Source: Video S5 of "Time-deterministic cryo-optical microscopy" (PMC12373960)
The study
The authors build an open-top chamber on an inverted fluorescence microscope in which living cells can be frozen by pouring a cold liquid cryogen (propane and isopentane, about -185 °C) onto them while they are being filmed, and test the method on moving cells and calcium signals.

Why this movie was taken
It tests freezing at a chosen phase of the heartbeat motion. Cultured neonatal rat cardiomyocytes are loaded with Fluo-4, a calcium dye (shown in orange, brighter when free calcium is higher). Two separate recordings are side by side: left, cryogen applied with the aim of freezing in the contraction phase; right, in the relaxation phase. The cryogen was added by hand. Widefield fluorescence, 100 frames per second (10 ms per frame), 500 frames, printed clock from -4000 to 990 ms. The banner above each panel reads "Live" (red) or "Cryofixed" (blue). Scale bars 20 µm.

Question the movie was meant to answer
How do the Fluo-4 signal and the cells behave over time in each recording, before and after the cryogen is applied, and do the two recordings differ?

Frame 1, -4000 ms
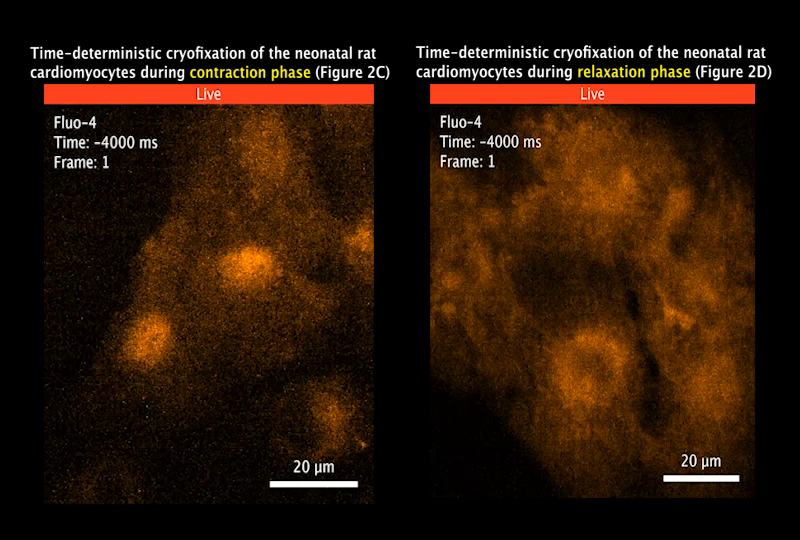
These neonatal rat heart muscle cells beat by cycling calcium. In cardiomyocytes generally, an action potential opens L-type calcium channels, and the entering calcium triggers ryanodine receptors to release more from the sarcoplasmic reticulum; neonatal cells, with immature stores, lean more on entry across the membrane. Calcium binds troponin C, letting myosin pull on actin, then SERCA and the sodium-calcium exchanger clear it and the cell relaxes. Fluo-4 reports the free calcium, which rises before shortening peaks, so calcium and motion are related but not the same phase. The experiment asks whether sudden freezing can halt both the ions and the sarcomeres at a chosen point in this cycle.

Both cultures are still alive and unfrozen. In the contraction recording the spread cytoplasm is dim, which fits resting, diastolic calcium, while compact ovals about 10 µm across stand out, probably nuclei, where Fluo-4 often collects or fluoresces more strongly, or thicker cell centres. In the relaxation recording the dye signal is more even across cells packed closely together, with one ring around a dimmer centre, perhaps perinuclear cytoplasm. Dye loading and cell thickness also set brightness, so one frame cannot show that calcium differs between the cultures, or fix their beat phase.

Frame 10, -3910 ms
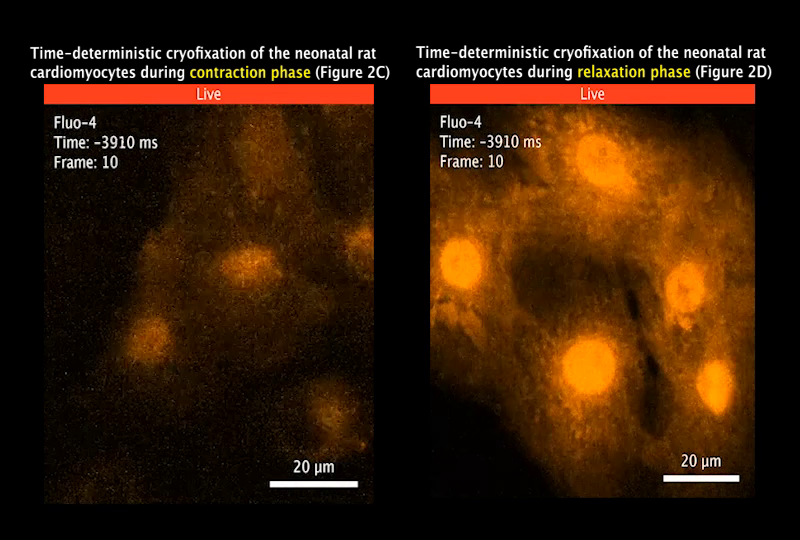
The cells in the relaxation recording carry a shared calcium transient upward; it was already rising when the recording began. Fluo-4 in the cytoplasm gains most of its remaining brightness within about 20-40 ms, as expected for a shared action potential opening calcium channels and triggering store release. The nuclei follow: the earlier ring was calcium-rich perinuclear cytoplasm around a nucleus still low in calcium, and by -3910 ms that centre has filled to a solid disc. Calcium probably diffuses in through nuclear pores, although local release at the envelope could contribute. The nuclei fill at different times, the upper and right-hand ones last, perhaps reflecting differences in nuclear geometry or nearby release. The central dim region brightens in step and by about the same proportion as the cytoplasm around it, so it is more likely a thin part of the beating sheet, or a dark patch lit by its neighbours, than a silent cell.

The contraction culture does the opposite, fading steadily in its nuclei while its cytoplasm is already near its floor. These cells were therefore probably late in the falling phase of a transient, as SERCA and sodium-calcium exchange cleared calcium. A later rise would help exclude bleaching. Neither culture shows obvious shortening yet.

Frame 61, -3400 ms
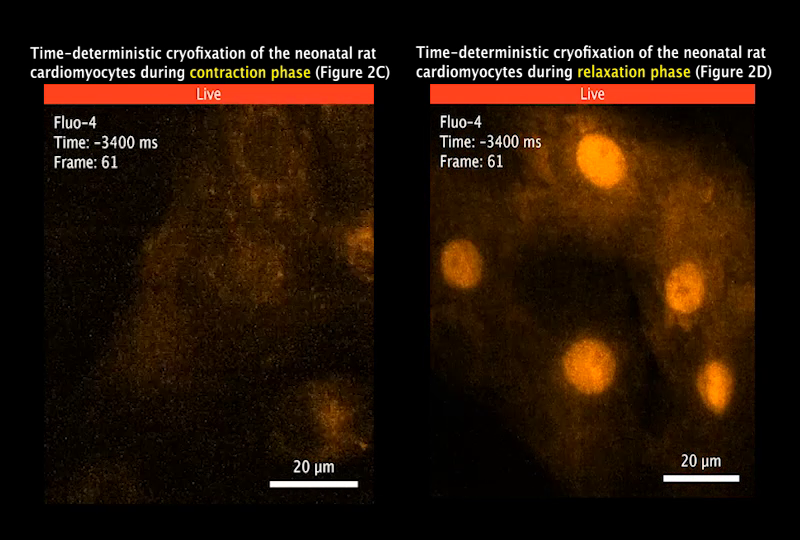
The relaxation culture is now clearing its calcium transient, and the cytoplasm empties before the nuclei. Fluo-4 rose within tens of milliseconds, but its cytoplasmic signal falls gradually over several hundred, as expected when release ends quickly and SERCA and sodium-calcium exchange must pump calcium out. The nuclei still stand out sharply at -3400 ms, although the left and lower ones have clearly dimmed. Nuclei have little clearance of their own, so their calcium probably drains back through the pores to the pumps outside; near-saturated display brightness may hide their earliest decline. The central dim region darkens too, so it has either a weak transient or blur from its neighbours.

In the contraction culture, two nuclei fade almost into their cytoplasm while bright spots at the right edge and lower right persist. That selective loss argues against simple bleaching and shows the early nuclear contrast was mostly calcium, rather than dye accumulation or thickness. No clear shortening or re-lengthening is visible in either culture.

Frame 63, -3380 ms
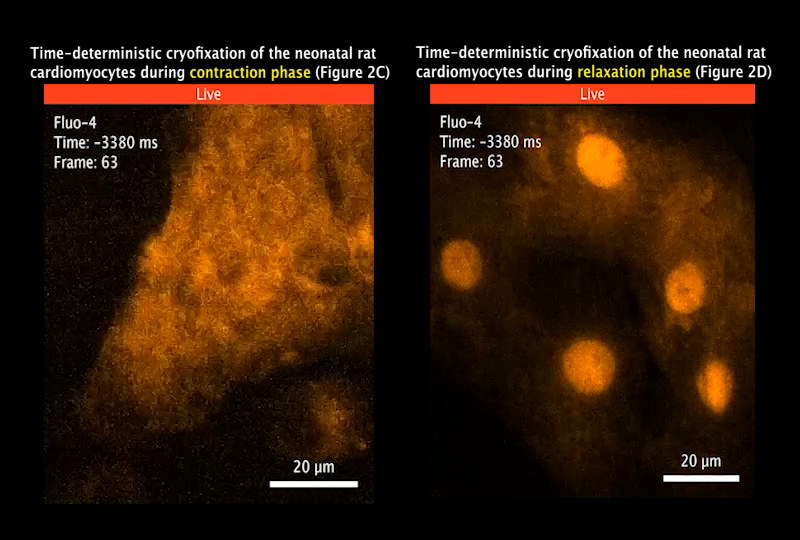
The main cell in the contraction recording now fires its own calcium transient. Its dim cytoplasm is already brighter at -3390 ms and bright to its margins by -3380 ms. Calcium waves passed from store to store typically travel about 100 µm/s, only 1-2 µm in this time, so a rise across tens of micrometres in 20 ms points to an action potential opening channels throughout the membrane and triggering release at many sites. The recovery also supports calcium clearance, not bleaching, as the cause of the earlier fading.

The nuclei lose their outlines within the bright, uneven cytoplasm; widefield blur from above and below hides whether they have begun to fill. The bright patch at lower right barely responds, so it probably belongs to a cell that is not coupled or not excitable. The cell margin has not clearly shortened, as expected if force lags calcium.

The relaxation culture barely changes, still clearing slowly, so the two recordings are at opposite calcium phases.

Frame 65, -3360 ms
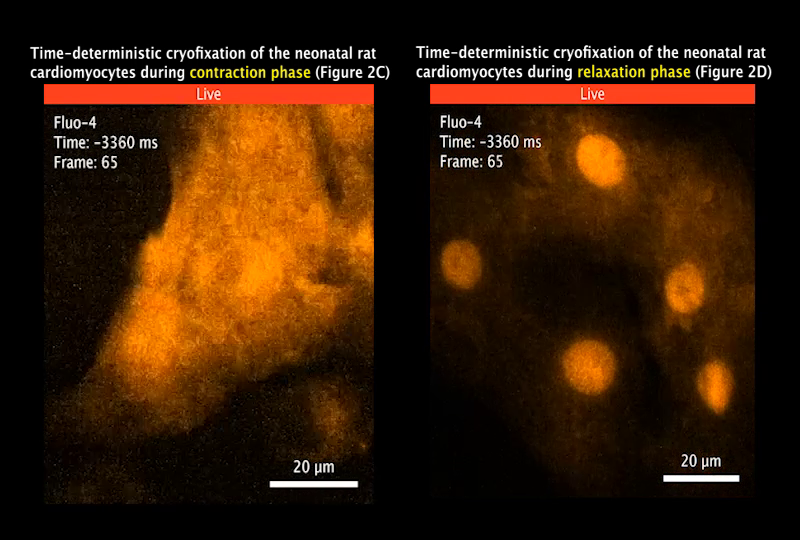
Calcium is still rising in the main cell of the contraction recording, and it now appears to be reaching the nuclei. Fluo-4 brightens further throughout the cytoplasm, and two broad ovals emerge above it, the central one by -3370 ms and the lower-left one clearly by -3360 ms. The nuclei lag the first cytoplasmic rise by only about 20-30 ms, which is quick for calcium slowed by buffers. The nuclei may therefore be flat, with short diffusion paths through their pores, or calcium may be released close to the envelope. Perinuclear cytoplasm above and below could also add to the widefield signal.

The neighbour across the narrow dark cleft brightens at almost the same time, probably because gap junctions share the action potential. The lower-right patch again shows little response. Troponin should be loading with calcium, yet the main cell's margin shows no clear inward movement, so shortening is not yet established.

The relaxation culture changes little; its nuclei still hold calcium above a dim cytoplasm.

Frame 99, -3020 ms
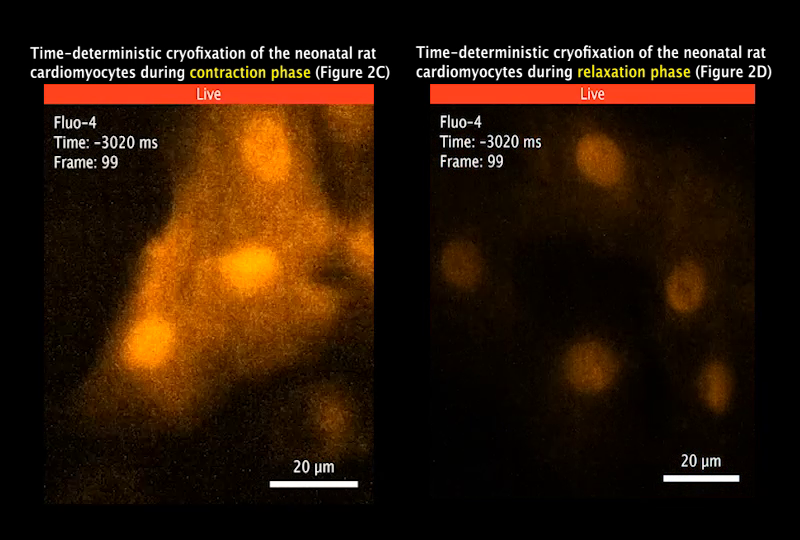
The main cell in the contraction recording now turns its calcium transient into shortening. Its free margin, between the upper and lower-left nuclei, creeps inward by somewhat under a micrometre and reaches its furthest point at about -3060 to -3030 ms, some 350 ms after Fluo-4 first rose and well after calcium peaked in the cytoplasm. That lag fits force building as troponin loads and cross-bridges attach, and the small excursion fits a cell held by its substrate and neighbours. A separate blur begins abruptly at -3230 ms and recurs until about -3050 ms; the lower-right cell, which had no calcium transient, dims and softens in the same frame, so the whole field lost focus and the blur is not evidence of contraction.

Cytoplasmic calcium is high at about -3300 ms and then falls gradually, probably through SERCA and sodium-calcium exchange. All three nuclei had filled by about -3300 ms and now stand out because their calcium lingers. This repeats the order seen in the relaxation culture, cytoplasm clearing first.

The relaxation culture approaches diastole: its nuclei keep draining into near-dark cytoplasm, with no second transient about 1 s after the first began.

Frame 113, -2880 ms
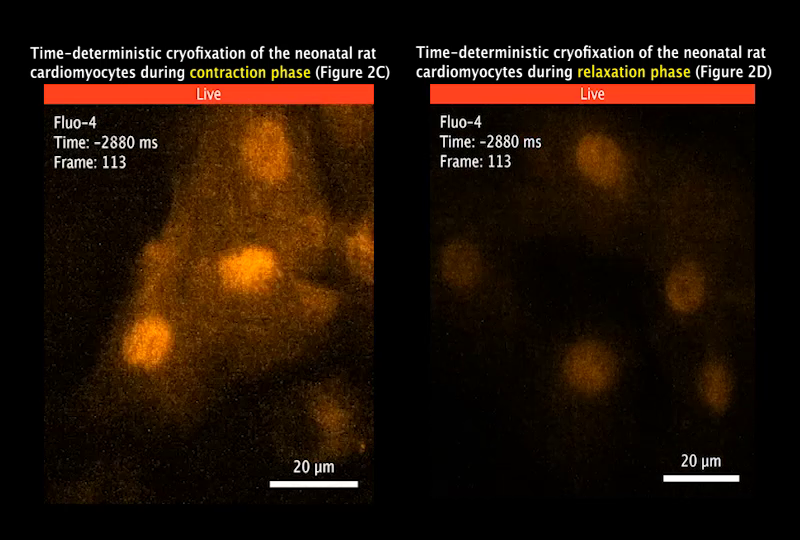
The main cell in the contraction recording is clearing calcium smoothly and has begun to re-lengthen. Its cytoplasm loses over half of its remaining Fluo-4 signal in 140 ms, fading together from centre to margin with no retreating front. That suggests removal everywhere at once, by SERCA throughout the cell and sodium-calcium exchange at its membrane. The free margin moves back outward by roughly 0.4 µm over the same period but has not reached its resting place, so cross-bridges are probably detaching as troponin gives up calcium. Relaxation thus runs alongside calcium clearance, not ahead of it.

The three nuclei do not empty equally. The upper one dims clearly, while the central and lower-left ones stay bright, perhaps because they are thicker or exchange more slowly through their pores, though display saturation could hide some of their loss. The neighbour across the cleft fades in step, consistent with its shared activation.

The relaxation culture scarcely changes: its nuclei fade slightly and no new transient comes, over a second after the last, so it beats more slowly or irregularly.

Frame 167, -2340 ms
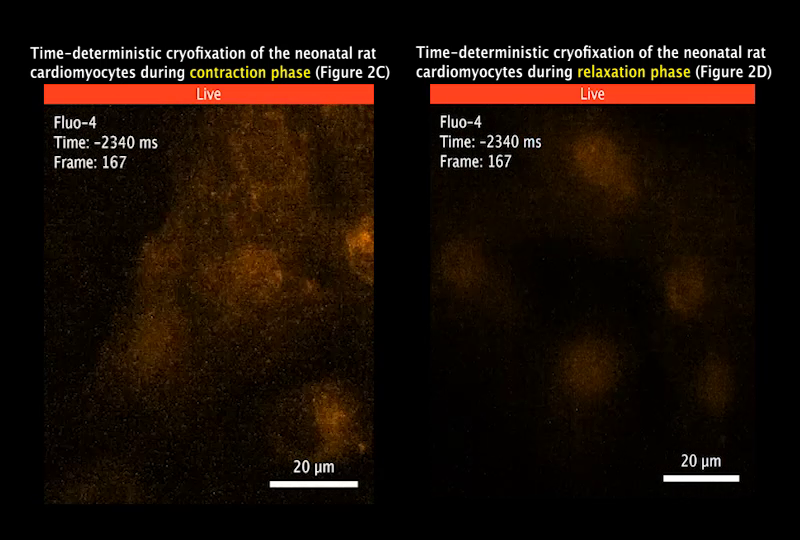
The main cell in the contraction recording completes its return to diastole, in both length and calcium. Its free margin is back near its resting position by about -2650 ms, as its cytoplasm nears its floor by about -2610 ms. The nuclei follow in turn: the upper one blends in first, then by -2340 ms the lower-left and central ones are only slightly brighter than their surroundings. This unequal draining probably reflects different volumes or pore exchange. The upper nucleus is now a faint outline around a dimmer interior, so perinuclear cytoplasm or organelles hold more signal than the nucleoplasm. Fine cytoplasmic specks emerge, perhaps dye trapped in organelles, and a small spot brightens on the cell's right-hand process at -2350 ms, possibly a local store release.

The bright spot at the right edge has faded with the main cell to a high baseline, so it shares the beat; only the lower-right cell stays steady, with separate calcium control or none.

The relaxation culture's nuclei keep dimming. A spot flares at its left nucleus at about -2830 to -2790 ms without spreading, which suggests a brief local release between beats. The upper and left nuclei lose their crisp edges, perhaps from focus drift. Both cultures now rest at low calcium together.

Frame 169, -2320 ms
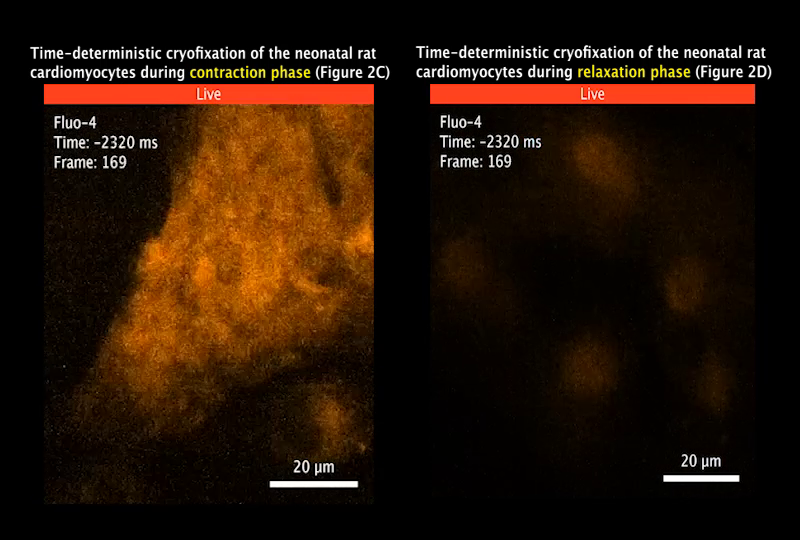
The main cell in the contraction recording fires its second calcium transient, about 1.06 s after the first, a pace near 57 beats per minute if it holds. Fluo-4 brightens across the whole cytoplasm by -2330 ms and strengthens to the margins by -2320 ms, with no travelling front, again pointing to an action potential that triggers entry and release at many sites. The cytoplasm had been near its floor for only about 300 ms, so SERCA had probably refilled the stores enough to support another strong release.

The nuclei lose their outlines as surrounding calcium overtakes them. Bright patches beside the central nucleus may mark thicker perinuclear cytoplasm or dense release sites; whether the nuclei are filling is unclear. The neighbour across the cleft brightens within the same 20 ms, supporting electrical coupling, while the lower-right cell again stays out. The margin has not clearly shortened, as expected so early.

The relaxation culture remains in diastole, so the recordings are out of phase again.

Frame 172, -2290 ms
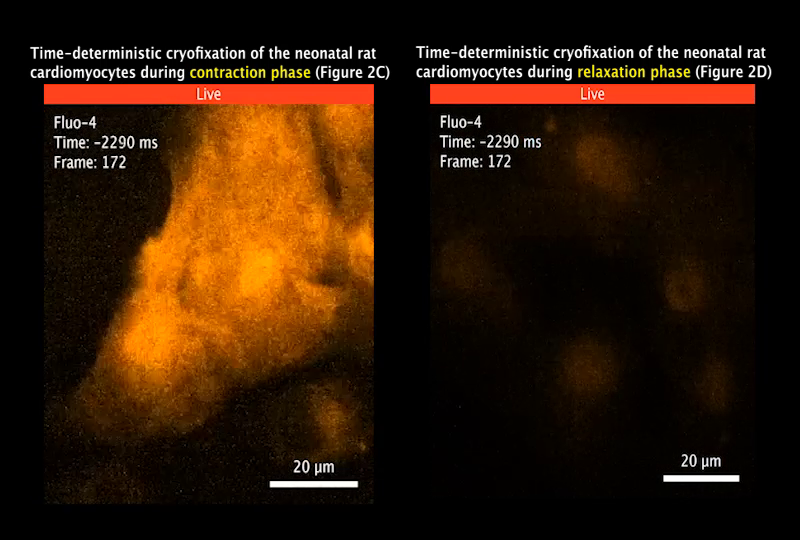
The main cell in the contraction recording is still raising its calcium, and its nuclei are filling again. Fluo-4 strengthens across the cytoplasm, while the central and lower-left nuclear regions emerge above it by -2300 ms, about 30 ms after this beat's first rise. That nearly repeats the first beat's delay, so fixed geometry, such as short paths through the pores or release sites near the envelope, probably sets it. The upper nucleus does not yet stand out.

The cytoplasm also turns from patchy to smoother, perhaps as calcium from separate release sites spreads and merges, though display saturation may flatten the contrast. The neighbour across the cleft brightens in step, and the lower-right cell again does not. The margin shows no clear shortening, consistent with force still lagging.

The relaxation culture stays dim overall, but a small spot flares near its upper nucleus at about -2290 ms, roughly doubling in brightness while the cytoplasm around it stays at its floor. That isolated change fits a local store release, a few ryanodine receptors opening without recruiting the cell, better than a focus shift, which would alter its surroundings too.

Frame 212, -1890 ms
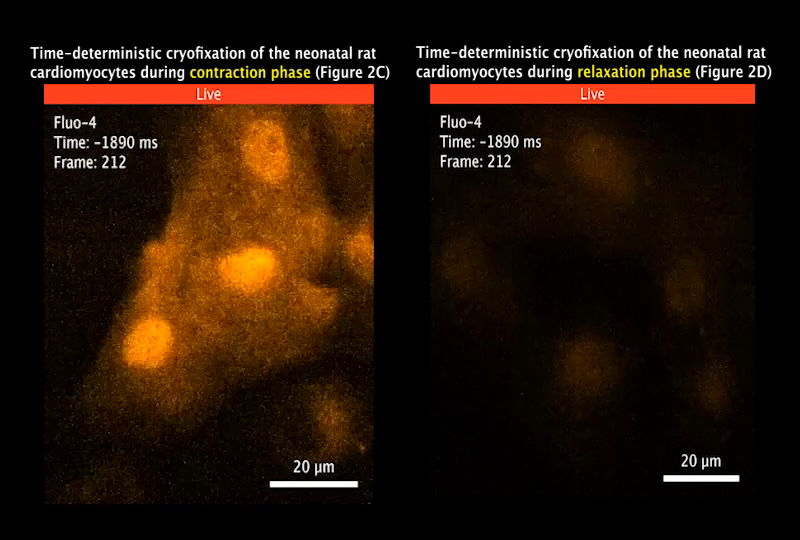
The main cell in the contraction recording shortens again as it passes from calcium release to clearance. Its free margin creeps inward about half a micrometre and is furthest in at about -1980 to -1920 ms, some 350-400 ms after Fluo-4 rose, while calcium is already falling. Compared at similar brightness on the rising and falling sides of the transient, the margin is further in on the falling side, so the shift is not just brightness spreading the edge. This repeats the first beat's lag and marks it as contraction.

Cytoplasmic calcium stays high until about -2160 ms, then falls throughout the cell, much dimmer by -1890 ms, as SERCA and sodium-calcium exchange work against calcium that troponin and other buffers give back. The central and lower-left nuclei brighten further by -2220 ms. The upper one emerges last, becoming distinct by about -2160 to -2090 ms, yet is already dimmer than the central one. Since it also dimmed first last beat, slow pore exchange alone does not explain it; it may be thinner or reach a lower calcium peak. Small dark spots inside it could be nucleoli.

The relaxation culture has no shared transient, but one side of its lower nucleus brightens for about 100 ms near -2070 ms and a spot flares at its left nucleus, further local releases in a long diastole.

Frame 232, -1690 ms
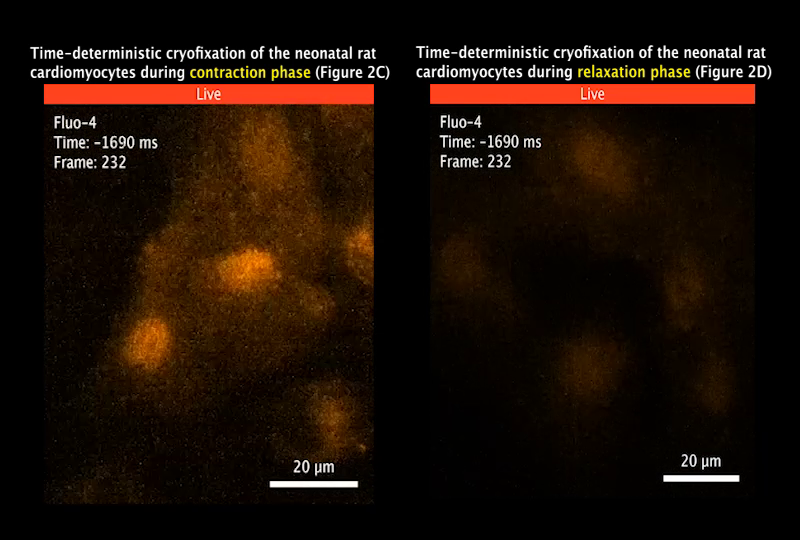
The main cell in the contraction recording is finishing its second calcium clearance, now about 640 ms after the beat began, and is re-lengthening as it does so. Cytoplasmic Fluo-4 keeps falling together from centre to margin, with no retreating front, as expected if SERCA and sodium-calcium exchange work throughout the cell. The free margin moves back outward through the same period and has regained much of its resting position by -1690 ms, so cross-bridges probably let go as troponin loses calcium. As the cytoplasm empties, the gradient across the nuclear pores should draw calcium out of the nuclei. All three dim: the upper one is only a faint oval by -1690 ms, while the central and lower-left ones fade but still stand out.

This repeats the first beat's order, so a stable property of each nucleus, such as thickness, pore exchange or dye content, probably sets the difference. Fluo-4 itself binds calcium and may prolong these tails.

The neighbour across the cleft and the bright spot at the right edge fade in step, while the lower-right cell stays steady.

The relaxation culture stays in diastole without a shared transient, though a spot flares in its right-hand cell at about -1880 to -1850 ms, another local release.

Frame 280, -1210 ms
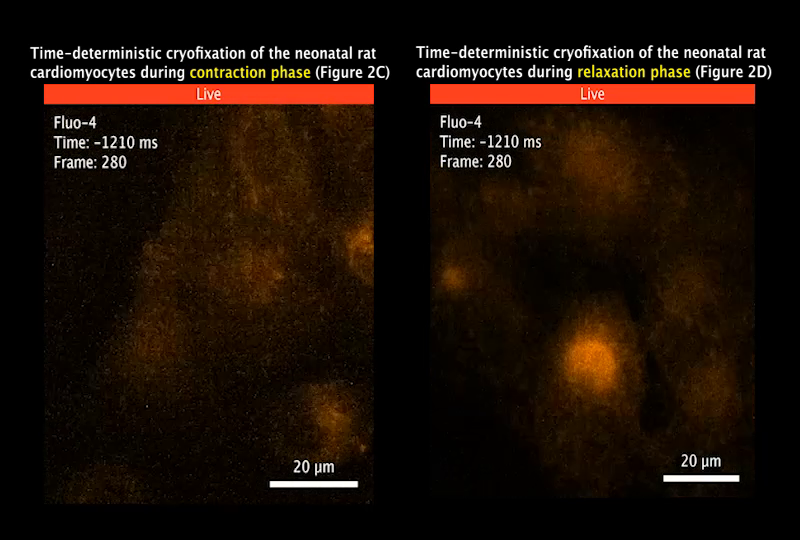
A resting cell in the relaxation recording releases calcium on its own, as a slow wave rather than a beat. Two Fluo-4 spots appear beside its lower nucleus at about -1480 to -1470 ms, merge into a crescent around one side by -1370 ms, then widen while most of the nucleus stays dark. The edge advances at roughly 50 µm/s, fitting ryanodine receptors triggering their neighbours store to store, perhaps because stores became overfull during the long pause. The wave does not sweep the cell: it stops spreading by about -1300 ms, once it covers a patch some 20 µm across centred on the nucleus, and from then on mainly the nucleus fills, becoming a bright disc by -1210 ms.

A second release site, between the left and upper nuclei, lights at -1550 ms and wanders slowly for over 200 ms without spreading far, and a spot brightens at the left nucleus by -1230 ms. Several stores are therefore discharging locally late in this diastole. Surrounding cytoplasm is also slightly brighter at -1210 ms, possibly the start of a shared transient.

The contraction culture reaches diastole as its nuclei drain. Its third beat is slightly overdue against the 1.06 s interval, so its rhythm is not strictly fixed.

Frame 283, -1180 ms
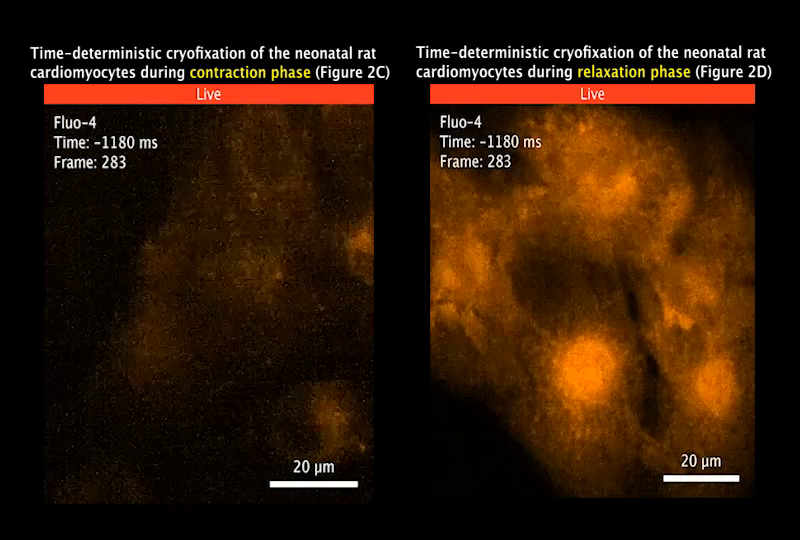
The relaxation culture fires its second shared calcium transient, about 2.8 s after the first, confirming that the faint cytoplasmic rise at -1210 ms was its start. Fluo-4 brightens in cells on both sides of the dark cleft by -1200 ms and strengthens through -1180 ms. The preceding wave took about 170 ms to spread over one nuclear region and had then stalled for nearly 100 ms, so this near-simultaneous rise across the field points to an action potential shared through gap junctions. The wave and other local releases may have helped trigger it, since exporting calcium through the sodium-calcium exchanger carries depolarizing current, but a pacemaker cell outside the field could equally have set the timing.

The lower nucleus, already loaded by the wave, brightens further. The lower-right nucleus becomes a distinct disc only at -1180 ms, about 20-30 ms after the cytoplasm, while the upper one still shows a brighter crescent along one side. The central region rises with its neighbours but remains dim. No clear shortening accompanies the rise yet.

The contraction culture stays in diastole, its third beat now about 90 ms overdue.

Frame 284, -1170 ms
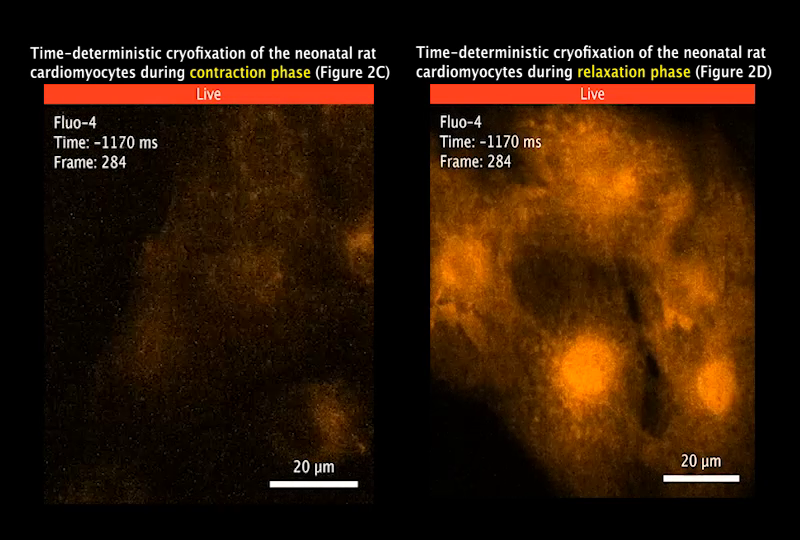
The relaxation culture's nuclei are still catching up with the shared calcium transient. The left nucleus, which at -1180 ms was mostly a brighter strip of Fluo-4 along one side, becomes a rounder, more complete disc by -1170 ms, about 30-40 ms after the cytoplasm began to rise. That lag fits calcium entering through the pores from the perinuclear cytoplasm, although widefield signal from above and below the nucleus contributes too. Over the upper nucleus the crescent blends into a broader glow, leaving one compact bright spot on its right side, perhaps a nearby release site or a fold of the envelope.

Cytoplasmic calcium rises only slightly more, so the fastest phase of release is probably ending. The lower nucleus, loaded earlier by the wave, changes little, and the central region stays dim. Cell borders and the dark cleft hold position, so force has not visibly developed.

The contraction culture remains in diastole, with its third beat now about 100 ms late.

